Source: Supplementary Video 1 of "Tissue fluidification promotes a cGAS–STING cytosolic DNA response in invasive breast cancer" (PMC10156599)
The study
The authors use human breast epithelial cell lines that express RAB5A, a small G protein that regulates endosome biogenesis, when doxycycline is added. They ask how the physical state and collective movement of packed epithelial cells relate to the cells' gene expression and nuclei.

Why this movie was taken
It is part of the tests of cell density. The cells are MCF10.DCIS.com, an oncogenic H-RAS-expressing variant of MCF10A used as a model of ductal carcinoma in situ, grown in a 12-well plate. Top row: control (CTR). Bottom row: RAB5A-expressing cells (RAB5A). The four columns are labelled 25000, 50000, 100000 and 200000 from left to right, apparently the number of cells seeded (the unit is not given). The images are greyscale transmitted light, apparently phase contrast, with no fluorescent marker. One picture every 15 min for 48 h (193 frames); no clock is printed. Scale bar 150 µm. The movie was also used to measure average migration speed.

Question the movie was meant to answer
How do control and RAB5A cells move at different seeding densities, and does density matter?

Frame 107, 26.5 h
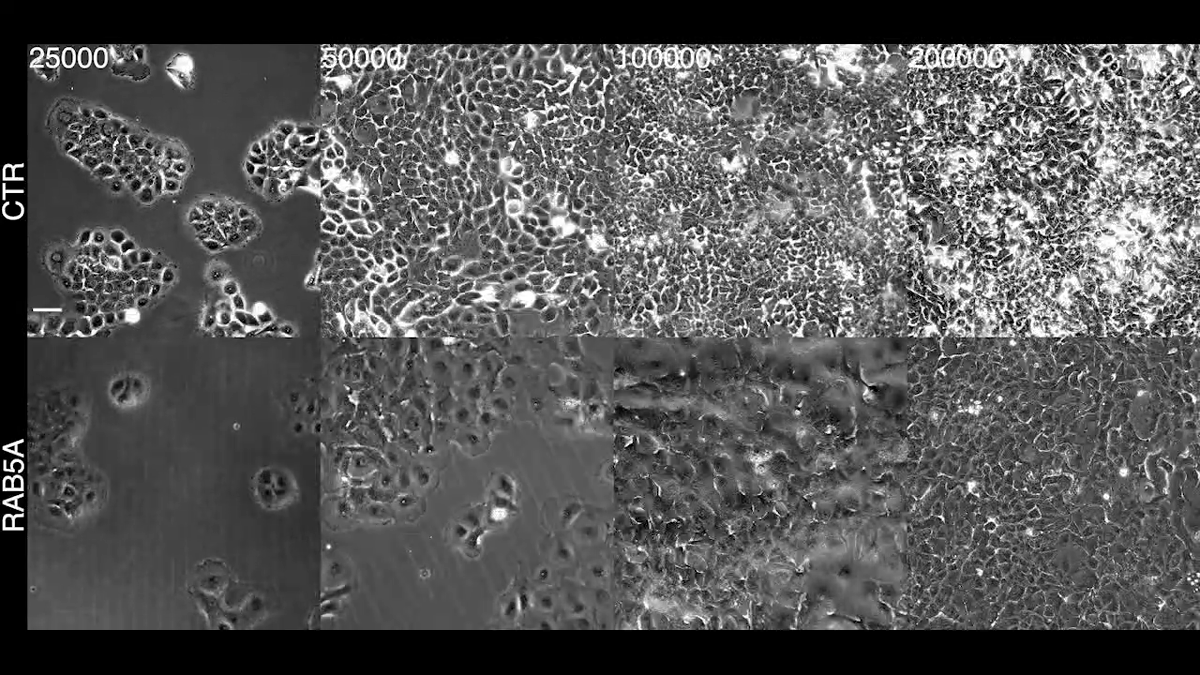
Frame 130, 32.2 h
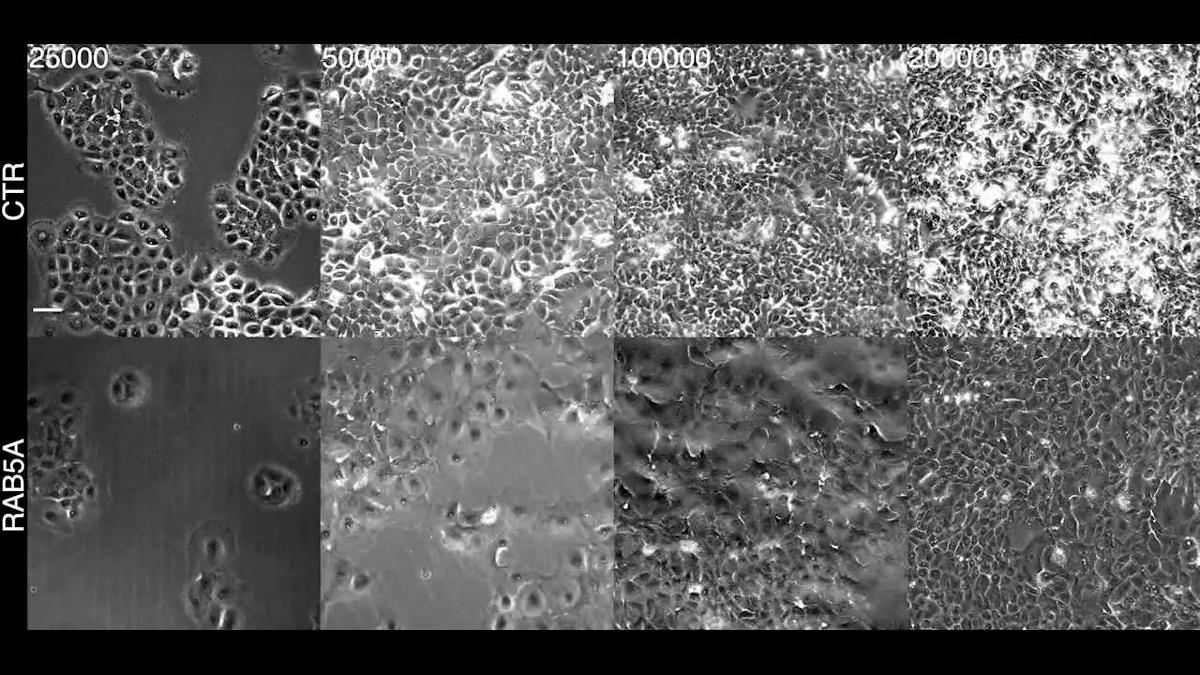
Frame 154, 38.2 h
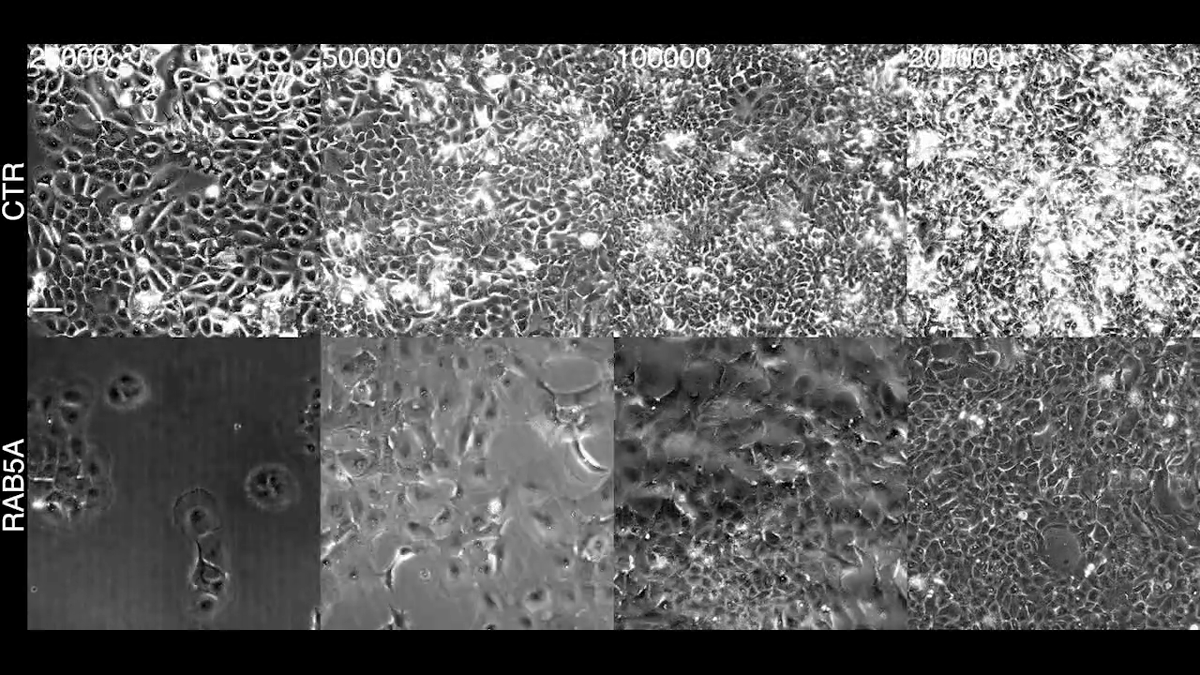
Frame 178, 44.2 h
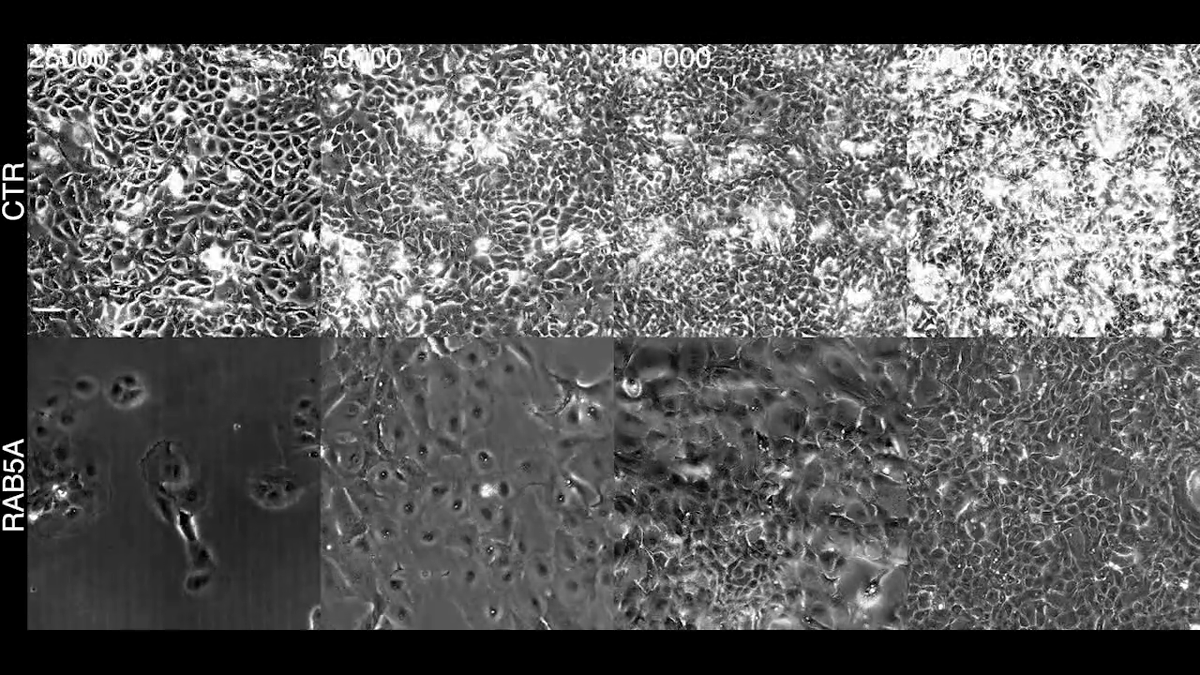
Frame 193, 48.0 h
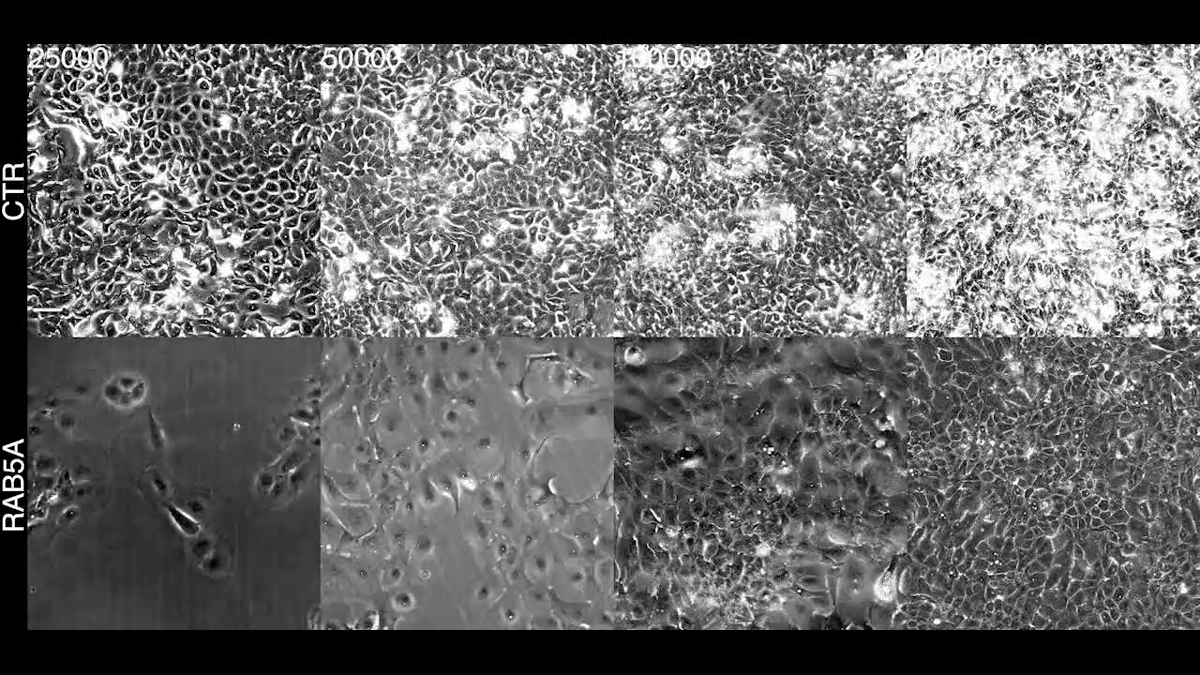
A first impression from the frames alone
A low-density RAB5A group polarises into a leader-led chain and migrates persistently while closed round islands beside it stay put. My notes treated sparse RAB5A cells as ruffling with little advance. In the close-ups the front cell of this group opens one broad one-sided lamella by about 26-30 h. Its nucleus then moves steadily the same way to 48 h, by roughly six or seven cell diameters from 31.5 h, with the lower cells stretched behind it in a row. Two round islands in the same field shift by much less than a cell over most of the movie, and a fixed speck rules out stage drift. RAB5A cells may therefore not lack motility at low density: a closed island with lamellae all round could cancel its own traction, and motion would start once the rim symmetry breaks. This is an inference from one chain.

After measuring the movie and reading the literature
One sparse RAB5A group becomes a travelling chain
In one sparse culture, one small group of RAB5A-expressing breast cells travelled behind a broad front cell for about 20 hours while two round neighbours stayed put, but a second elongated group did not travel, and the cause was not tested.

The mechanism proposed for this finding could not be tested here. It needs many matched RAB5A and control groups, force measurement, or imposed symmetry breaking. The movie gave four small RAB5A groups that I followed: one of two elongated groups travelled, and neither of two round islands did.

The travelling group is real. About six cells at the bottom edge of the sparsest panel set off as a row behind one broad front cell. The front nucleus moved 159 px between frames 105 and 193, at 7.2 px/h, with a net-to-path ratio of 0.93. A fixed speck stayed within 1 px. The two round islands shifted about 7 px or less in the sampled positions up to 40 h; later the right one joined a neighbour. The front cell overstates the group: over the last 10 h it moved about 92 px and the tail nucleus about 44 px. By the end the front cell has lost its fan and is drawing away from a row that has nearly stopped.

The group was never a closed island. From about 8 h it had a broad lamella on its left and another protrusion on its right. From 12 to 24 h it hardly moved, despite the left lamella. The right edge then withdrew between 22.5 and 24 h, and the upper front began a steady climb at 24-25.5 h. Release of an opposing pull fits this order, but it is an inference from one group. The right edge had also dipped at 16.5 h and returned with no departure, and part of the group was below the frame.

Other results count against a wider claim. The second elongated group, in the 50000 panel, stayed in place; it too had lamellae at both ends, so it does not separate the explanations. Two control fronts at 25000, read by eye, moved at roughly 6-8 px/h, though at edges of larger groups. Nothing here is shown to depend on RAB5A. The wound movie has no isolated groups.

Extended Data Fig. 2c plots only average speed by density, where sparse RAB5A cells are slowest, and my own measurement agrees. I found no mention of sparse chains or leaders in the passages read. The nearest paper opened shows RAB5A spheroids of this line spreading collectively with dynamic lamellipodia. What is left as new is the timing in one group. The printed scale bar implies 66 µm between packed nuclei, so speeds stay in pixels.

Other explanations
1) Chance polarisation of one leader cell, which pulls the rest; the island comparison is coincidence, 1 chain against 2 islands (about 30%). For: the leader outruns the row and the tail moves at about half its speed. Against: followers keep up for about 15 h.
2) Influence from outside the frame, such as a connection below the bottom edge or its release (about 15%). For: a cell bridges to the edge from frame 7 until about 137-150. Cannot be tested.
3) Guidance by neighbouring groups or a soluble cue (about 5%). For: the leader ends at the top island. Not tested.
4) Stage drift: excluded by the fixed speck.
5) RAB5A-specific behaviour: not supported. In the control 25000 panel 2 edge cells or fronts followed by eye moved at similar rates: about 49 px in 6 h (frames 99-123) and about 45 px in 6.8 h (frames 111-138, same cell not certain). Both are at edges of larger groups, so not matched chains.

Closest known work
Nearest opened: PMC12442610 (keyword passages). RAB5A spheroids of the same DCIS line spread collectively with highly dynamic lamellipodia and have a larger centre-of-mass displacement on large ligand spacing. Same: RAB5A, whole-group movement, lamellipodia. Different: large spheroids, no comparison of closed with polarised small groups. Left as new: only the timing seen in one sparse group, that is, a long stall with protrusions at both ends and then departure.
PMC9943890 (opened, keyword passages): free T84 colonies rotate; its introduction describes a global tug-of-war through junctions. Different: rotation, no RAB5A, no chain. It cites Huang et al. 2005, 'Symmetry-breaking in mammalian cell cohort migration', a lead I did not read.
PMC12377714 (opened, passages): front-biased Ras, Rab5 and Rac1 activity in collectively migrating MDCK cells. Different: confinement release, biosensors.
PMC13117676 (abstract opening only): single-cell trains in microchannels.
PMC2913244 (abstract opening only): contact-dependent protrusion at free edges in neural crest clusters.
PMC5407454 (tried): not in the collection.

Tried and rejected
Stage drift. First PIV script failed, replaced by template-matching PIV. Automatic front detection is unusable after about 39 h and right-edge detection after about 33 h, so later positions come from the nuclear track. Control island segmentation merged as islands grew, so control movement was read by eye. Micrometre speeds rejected (scale bar inconsistent). A bright fold at frames 176-177 makes the nucleus step there less certain. My earlier 'partly supported' is lowered to 'cannot tell', because the counts are 1 of 2 elongated and 0 of 2 round groups.

